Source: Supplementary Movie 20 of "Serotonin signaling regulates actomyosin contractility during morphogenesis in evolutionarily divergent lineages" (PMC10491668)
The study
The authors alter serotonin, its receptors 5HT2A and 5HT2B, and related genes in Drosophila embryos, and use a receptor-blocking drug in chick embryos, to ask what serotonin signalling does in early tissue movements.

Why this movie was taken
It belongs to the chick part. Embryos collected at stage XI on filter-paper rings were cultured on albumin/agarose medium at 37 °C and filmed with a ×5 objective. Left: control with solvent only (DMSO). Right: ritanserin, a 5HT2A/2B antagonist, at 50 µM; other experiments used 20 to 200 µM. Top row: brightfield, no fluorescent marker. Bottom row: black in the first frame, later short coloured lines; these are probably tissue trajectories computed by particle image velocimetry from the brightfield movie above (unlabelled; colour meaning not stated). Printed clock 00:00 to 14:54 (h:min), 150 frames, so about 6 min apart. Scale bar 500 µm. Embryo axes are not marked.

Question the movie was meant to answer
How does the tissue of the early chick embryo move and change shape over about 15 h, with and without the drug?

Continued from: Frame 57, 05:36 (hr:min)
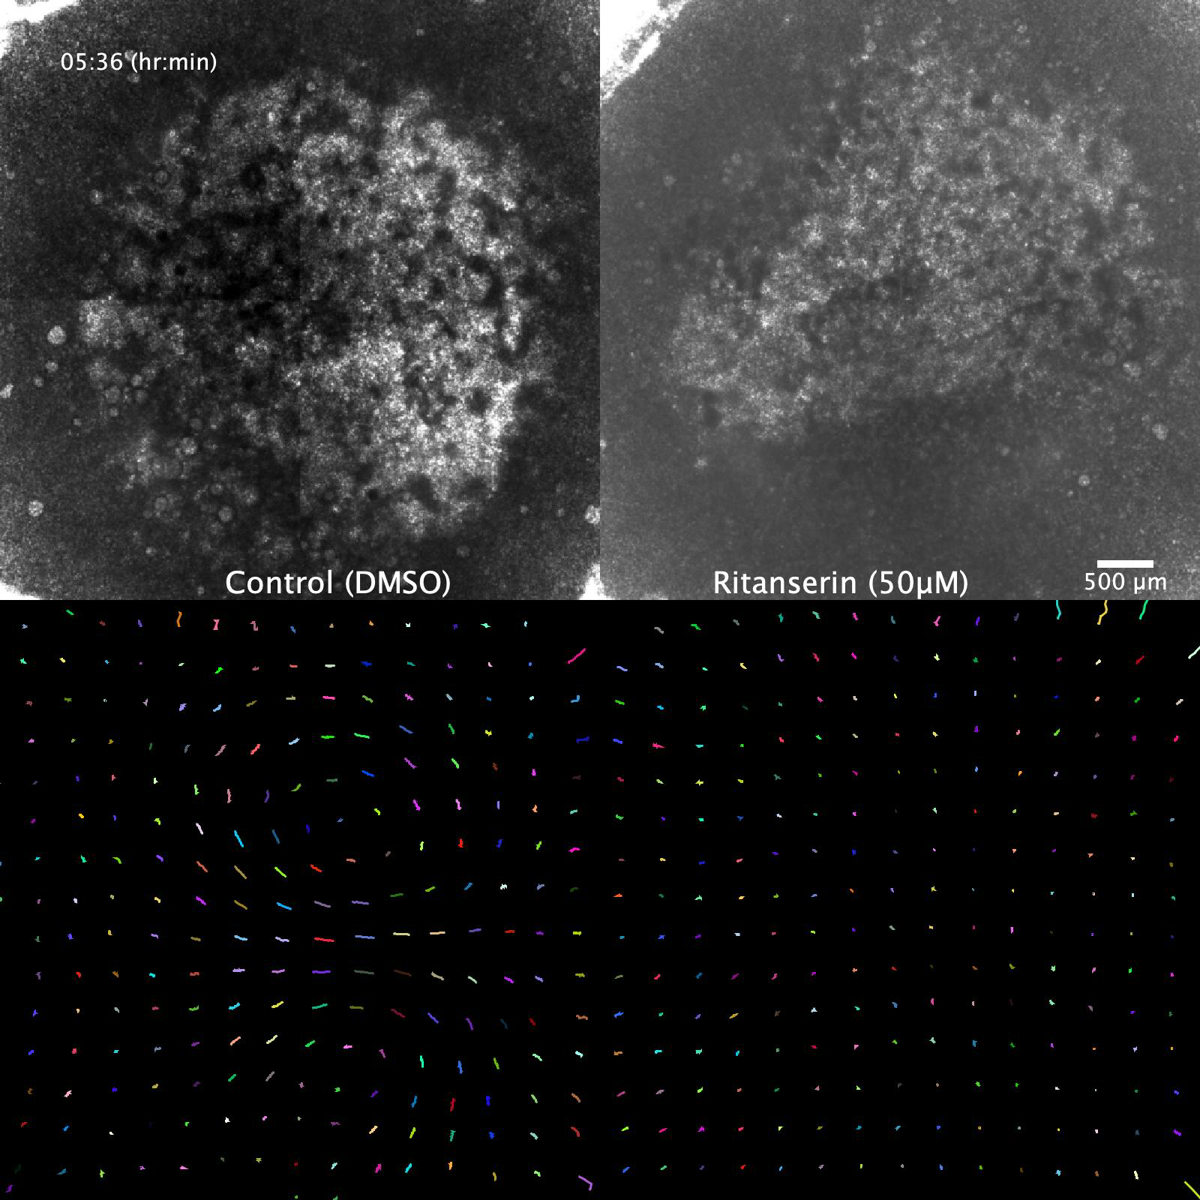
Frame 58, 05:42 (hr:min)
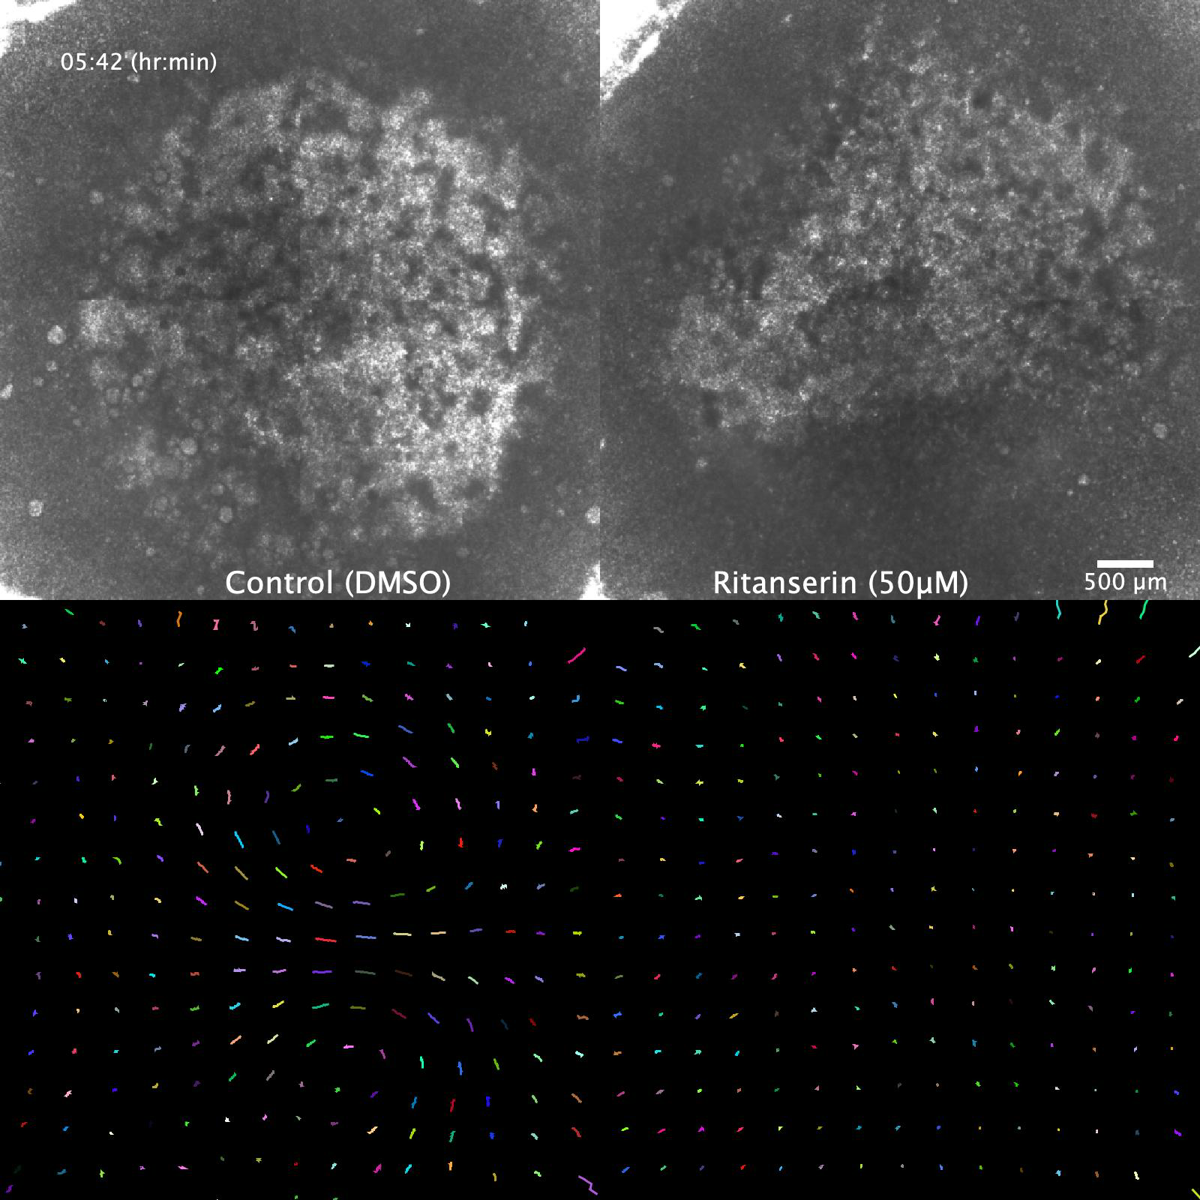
The control epiblast continues its paired polonaise flow with no new reorganisation: trajectories still converge from the presumed posterior flank, stream along the midline and turn outward on the far side. Six more minutes at about a micrometre per minute would barely extend these paths, so steady cell intercalation probably continues beneath an almost unchanged pattern.

The control's tissue regains its earlier paleness while its dark patches and yolky vesicles stay in place, which confirms that the darkening at 05:36 was a passing brightness change. The posterior shadow softens with it but still breaks at the tile seams, so a streak remains unproven.

The treated epiblast still shows short central paths and no closed loops. A seam now crosses its pellucida too, so small local changes in its contrast are not evidence of thickening, and the interval adds nothing to separate impaired contractility from delay or toxicity.

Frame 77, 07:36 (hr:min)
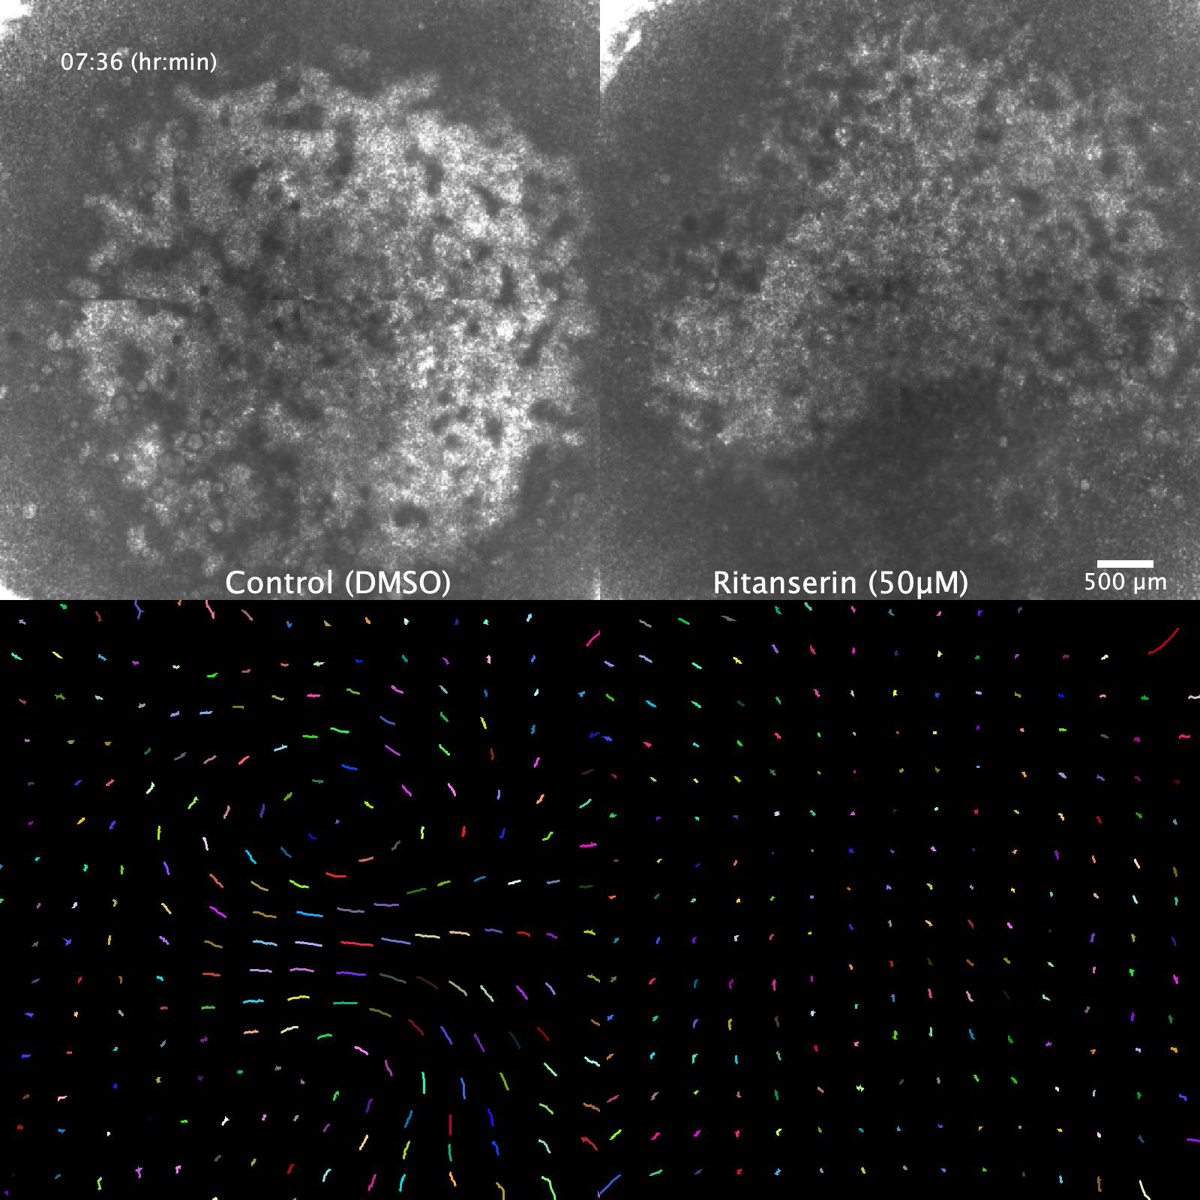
The control epiblast is strengthening its polonaise flow: midline paths lengthen from at most about 170 µm to roughly 220–270 µm, about 2 µm/min, and the stream fans farther into the presumed anterior half. One loop encircles a nearly still centre, while its partner has a strong outward limb but a weak return. Continued intercalation probably recruits more tissue into the circulation. The darker zone along the posterior midline could be early streak thickening, but tile shading still leaves this unproven.

The control's pellucida also expands anteriorly. A dark slit near that margin moves outward roughly 150–200 µm, and tissue beyond it becomes translucent, suggesting thinning or yolk loss as well as displacement.

The treated epiblast has started a weak paired circulation of its own. Tissue from its dark band enters the pellucida at about 0.5–0.8 µm/min while both flanks move back the other way, turning in opposite senses at about a third of the control's rate. This suggests the band is posterior: it darkens and its darkest part shifts inward by about 100 µm. The translucent area still enlarges at the flanks. Blockade thus leaves intercalation weakened rather than absent here, though delay or partial toxicity would look similar.

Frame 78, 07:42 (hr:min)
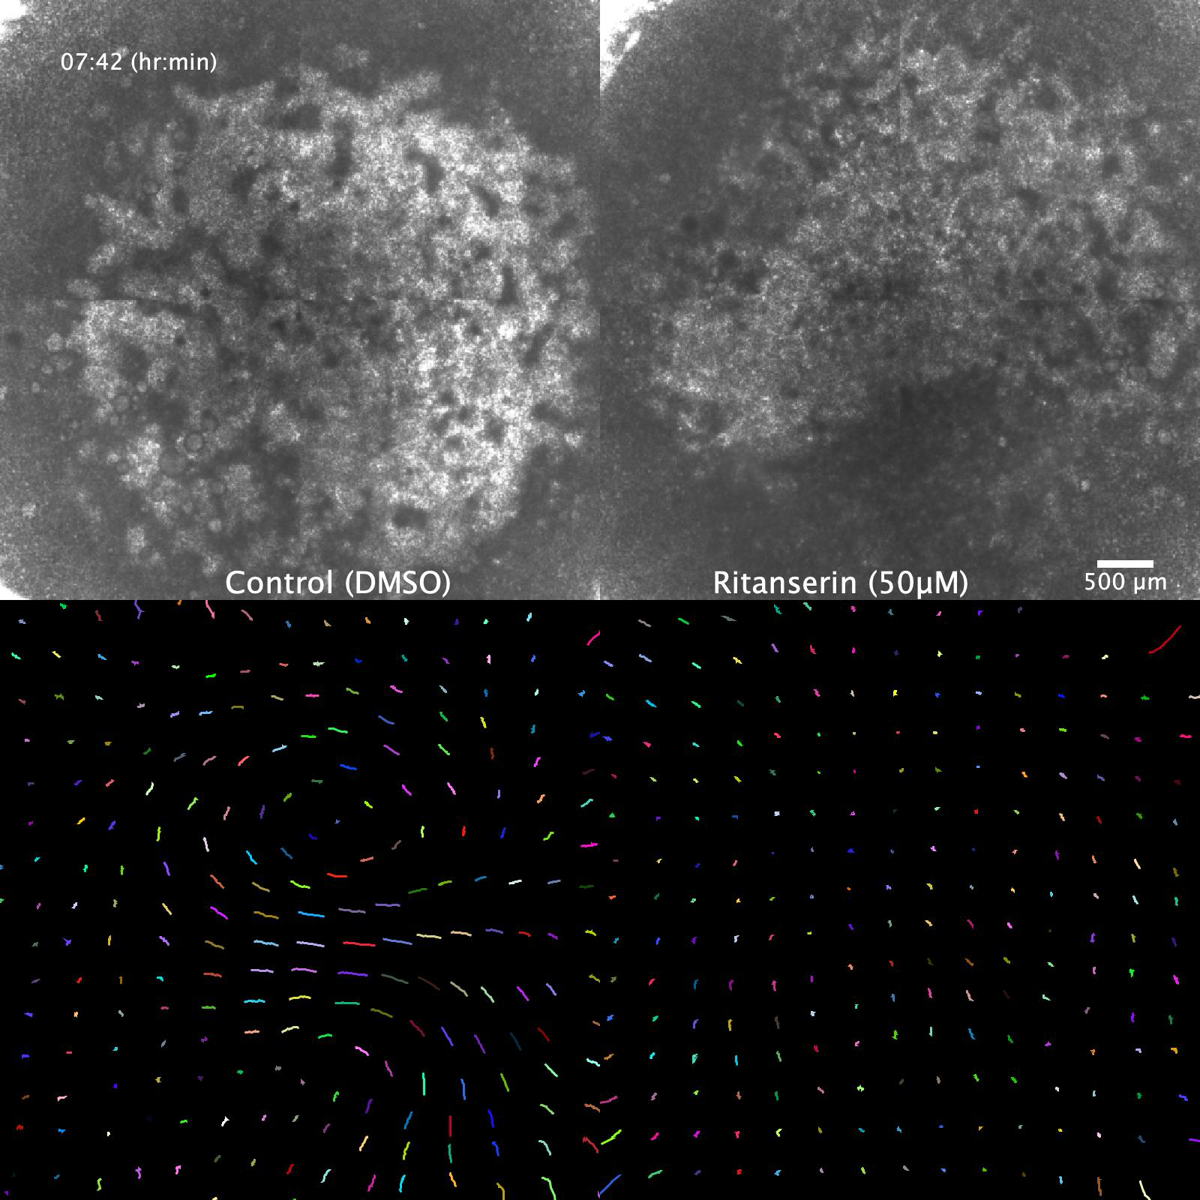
The control epiblast keeps its polonaise flow going without visible reorganisation. Its midline stream still runs from the presumed posterior flank and fans out anteriorly, with the more complete loop circling its nearly still centre and the partner's return limb still weak. At the roughly 2 µm/min the stream has reached, six minutes move cells only about a cell diameter, too little to reshape these paths. Intercalation is therefore probably continuing at a steady pace, although a brief change in speed would not show.

The control's dark slits and patches near the anterior margin hold their positions, so the pellucida's expansion is also too slow to resolve here. Slight shifts in overall contrast, without matching displacement, give no new evidence of streak thickening.

The treated epiblast keeps its slow paired circulation, still well under half the control's speed, so its interior paths stay short. This interval cannot separate weakened contractility from delay or toxicity.

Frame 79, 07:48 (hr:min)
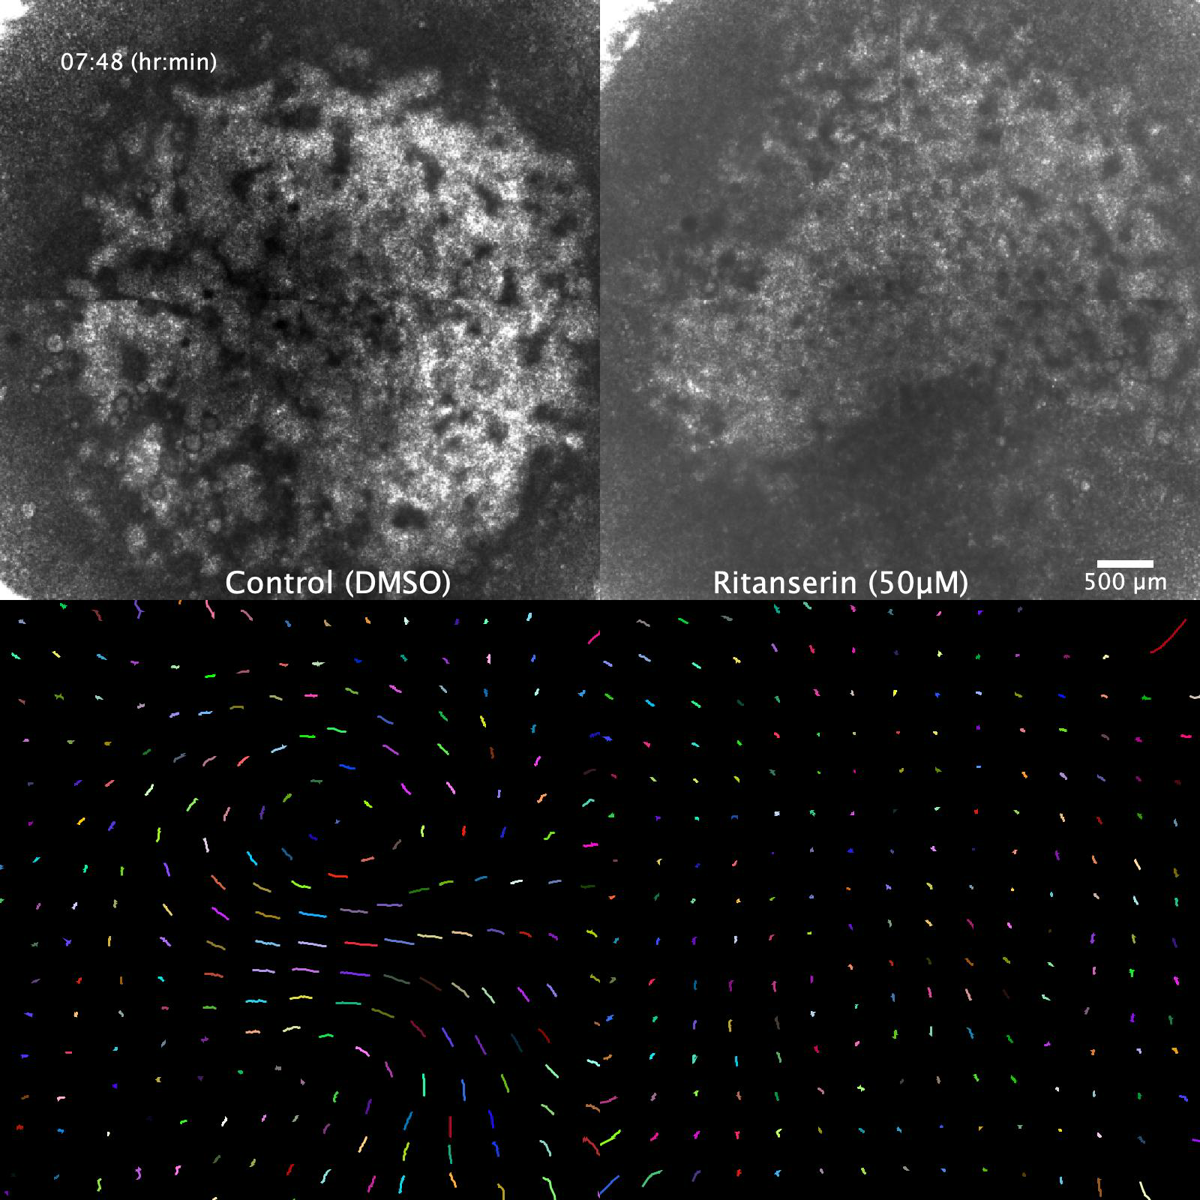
The control epiblast continues the same polonaise circulation. Midline tracks creep anteriorly by perhaps 10–20 µm, close to the limit of what can be read here, while both loops and the anterior fan keep their form. That is compatible with cell intercalation still feeding the stream, but six minutes is too short to show whether it is speeding up or slowing.

The control's pellucida and opaca darken together and their contrast rises, as at 05:36, yet the slits, patches and yolky vesicles stay in place. This is therefore a brightness change, not sudden thickening, yolk movement or cell death. The posterior-central shadow now stands out on both sides of the tile seam, which leaves early streak thickening possible, but it appears with the contrast change and has no defined streak edges.

The treated epiblast shows no change in its weak paired loops, and its interior tracks stay short, so the difference in flow strength persists without new evidence about its cause.

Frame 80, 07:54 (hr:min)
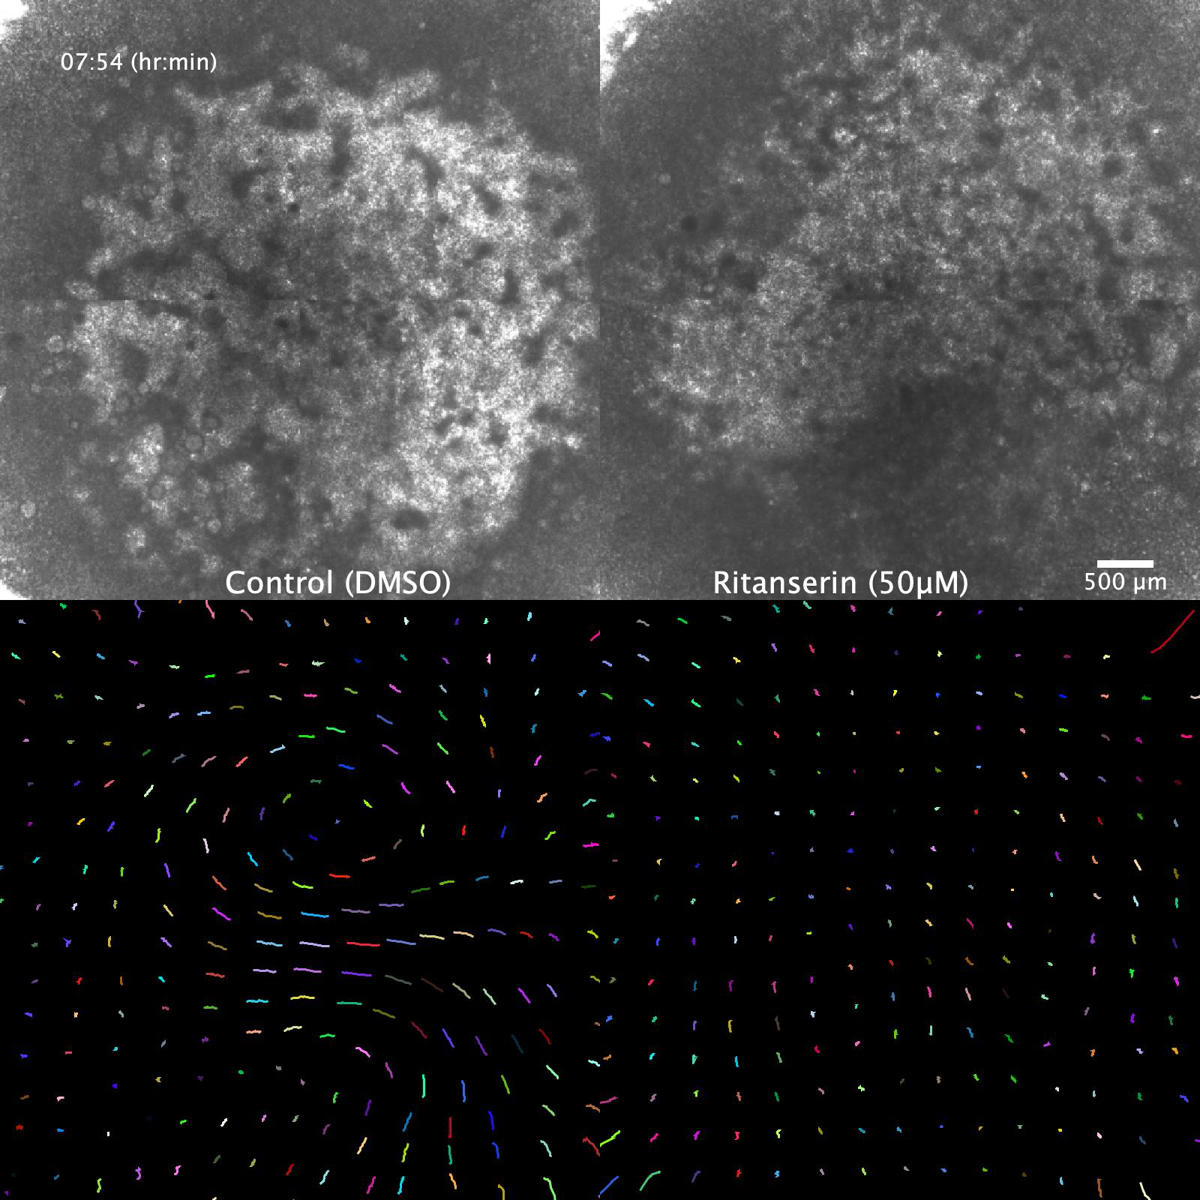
The control epiblast carries on its polonaise circulation without visible reorganisation. Its midline tracks, anterior fan and unequal loops keep nearly the same form, so intercalation is probably still feeding the stream, with too little displacement in six minutes to show any change in pace.

The control tissue regains its paler look while its slits, dark patches and yolky vesicles hold their places, so the darkening at 07:48 was a passing brightness change. The posterior-central shadow fades with it, which weakens the hint of streak thickening there: a truly thicker midline should keep its contrast with the neighbouring tissue, though a slight early thickening could still be hidden.

The treated blastoderm keeps its short interior tracks and slow paired turning. Its mottling and the dark zone beside the pellucida look a little stronger without moving, again probably from contrast. A single long track at one outer corner extends, but its neighbours do not follow, so it is not evidence of renewed tissue flow.

